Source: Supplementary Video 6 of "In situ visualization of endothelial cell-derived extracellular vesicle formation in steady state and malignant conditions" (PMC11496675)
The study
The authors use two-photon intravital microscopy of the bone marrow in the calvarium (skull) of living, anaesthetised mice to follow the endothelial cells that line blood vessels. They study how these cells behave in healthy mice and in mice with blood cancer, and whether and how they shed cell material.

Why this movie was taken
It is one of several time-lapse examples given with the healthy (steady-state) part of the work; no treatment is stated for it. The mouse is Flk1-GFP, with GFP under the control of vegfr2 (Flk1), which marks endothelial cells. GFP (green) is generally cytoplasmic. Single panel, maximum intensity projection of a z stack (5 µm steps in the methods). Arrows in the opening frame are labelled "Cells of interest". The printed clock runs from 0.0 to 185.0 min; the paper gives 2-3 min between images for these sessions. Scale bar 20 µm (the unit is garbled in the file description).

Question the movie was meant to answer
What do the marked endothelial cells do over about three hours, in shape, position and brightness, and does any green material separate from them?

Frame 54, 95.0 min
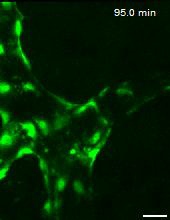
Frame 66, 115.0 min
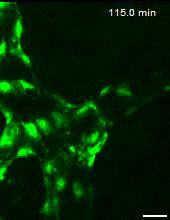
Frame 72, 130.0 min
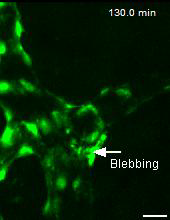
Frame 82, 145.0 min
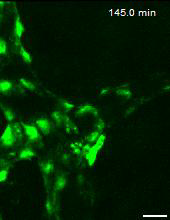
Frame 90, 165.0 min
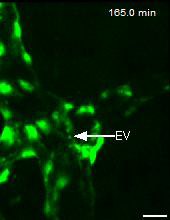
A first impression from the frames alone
Surviving endothelial cell cycles its fringe between beads and a solid arm instead of simply shedding it. Seen: specks at 87.5-97.5 min, mesh and threads at 115-130 min, a bead cluster beyond a dark gap at 145 min, a web joined to the body at 157.5 min, a thick arm at 165-170 min, then a bead chain again by 182.5-185 min. The body survives throughout and ends smooth and compact. Known: bead chains and blebs usually suggest apoptotic disassembly, and ordinary blebs cycle in minutes. Inference: this cycle takes tens of minutes and reverses at least once, which fits pearling and re-merging of a tethered membrane process or a reversible cytoplasmic reserve. Objects labelled EVs in single frames could then be still-attached beads, so snapshot counts would overestimate shedding. Phototoxic blebbing is an alternative.

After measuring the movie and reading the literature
Beads beside a vessel-lining cell merge, then reappear
In one living mouse, beads beside one blood-vessel lining cell gave way to a solid arm joined to the cell within about 20 minutes and beads then came back, but the images cannot show whether the beads had stayed attached all along.

The boldest claim that survives is small: in 1 cell in 1 movie, beads beside the cell gave way to a solid arm and beads then returned, once. None of four other movies gives a clear repeat; one, from a leukaemic mouse, has a weak unmeasured look-alike. The tests that would show the beads were attached (bleaching, a membrane label, faster imaging, raw z stacks, a death marker) cannot be run on this file.

At 145 min a bead cluster lies left of the cell body. In the next images the beads form a chain, a web and then a wedge; at 162.5-172.5 min the wedge is solid and joined to the body. From 175 min its tip bulges, at 180 min it stands apart, and at 185 min a bead chain is present. The grey level joining distal peak and body goes from 114 to 203-234 and back to 109-152. Three pairs of steady cells show nothing comparable, and drift, focus and brightness do not explain it.

Several results cut the claim back. The 87-97 min specks include a bead already present at about 65 min in the debris area of the other marked cell, so they are not an earlier phase of this fringe; 'cycles' is too strong. The solid arm is shorter than the bead cluster: with the most distal window the link stays at 90-142, and that zone dims from 88 to 56. A straight-line profile does not show the reversal for the same reason. The outermost bead was therefore drawn in or lost.

Partly attached material drawing in and beading again is the leading reading, below even odds. In its favour are the graded stages and the paper's z-slice panel with beads at 147:30 and an arm at 172:30 inside one cell outline. But in that slice the beads look separate, so loss of free beads followed by a new lobe is a serious rival. The arched neighbour fades as the arm fills; a weak side link makes it less likely as the source, not excluded. Apoptotic breakdown and light damage remain open; the authors call such shapes apoptotic-like.

The overcounting idea is weakened: the authors did not circle the 147:30 beads as EVs.

The paper prints two of the three stages without describing the conversion. Beaded apoptotic protrusions, minute-scale bleb retraction and recovery from blebbing are known. What is left as new is the return to beads and its time course of tens of minutes, in one cell.

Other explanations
(1) Free beads: earlier ones lost or adhering, then a NEW lobe from the body fills the place and itself beads (0.25). For: separate beads in the slice; outermost zone falls 88 to 56; an early bead came from the other cell's debris area; EVs touch wall cells (text). Against: chain and web stages in place, frames 83-88. (2) Neighbour's process supplying or overlying the arm (0.15, lowered after). For: arched cell's lower lobe falls from 134 to 90 between 145 and 165 min as the fringe rises from 102 to 115, correlation -0.36 over 130-185 min. Against: weak side link (46-111) and arm joined to body in a slice; the lobe does touch the body (lobe-body link 91-171), so it is not excluded. (3) Irreversible apoptotic disassembly with beaded protrusions (0.15). For: the authors call the shape apoptotic-like; neighbours round up. Against: body still bright at 185 min, but the movie stops there. Light damage could trigger any of these and is untested. Drift, focus, bleaching and held frames do not explain it.

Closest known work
Nearest: PMC11496675 (opened): same cell, bead and arm stages in Suppl. Fig. 4d; left as new: the return to beads and the time course. PMC4490561 (opened, passages): apoptotic monocytes make beads-on-a-string protrusions whose beads shear off; same look, cultured cells, no re-merging in the passages read. PMC4632591 (opened, passages): blebs retract over 1-2 min and repeat; reversible, but single blebs and about ten times faster. PMC10329692 (opened, passages): neuronal lines recover from blebbing and shrinkage once the stressor is removed; whole-cell recovery, no bead/arm conversion. PMC7018976 (abstract only): theory of beaded membrane tubes. PMC12528690 (abstract only): membrane left by retracting apoptotic cells yields large EVs.

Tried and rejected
Fixed-threshold component counts and local peak counts did not separate stages, even at 180-185 min where beads are visible, so they were not used. Straight-line kymograph minimum/maximum ratio does not show the reversal: it peaks at 0.82 at 160 min, then reads 0.41-0.48 during the solid-arm stage, because the arm no longer reaches the line's distal end; this agrees with the shortening in a check. The first connection measure was re-run with three distal windows and with steady-cell control pairs: the rise and fall hold for windows reaching x 76-79 and fail for the most distal one. Six literature searches found no identical case.

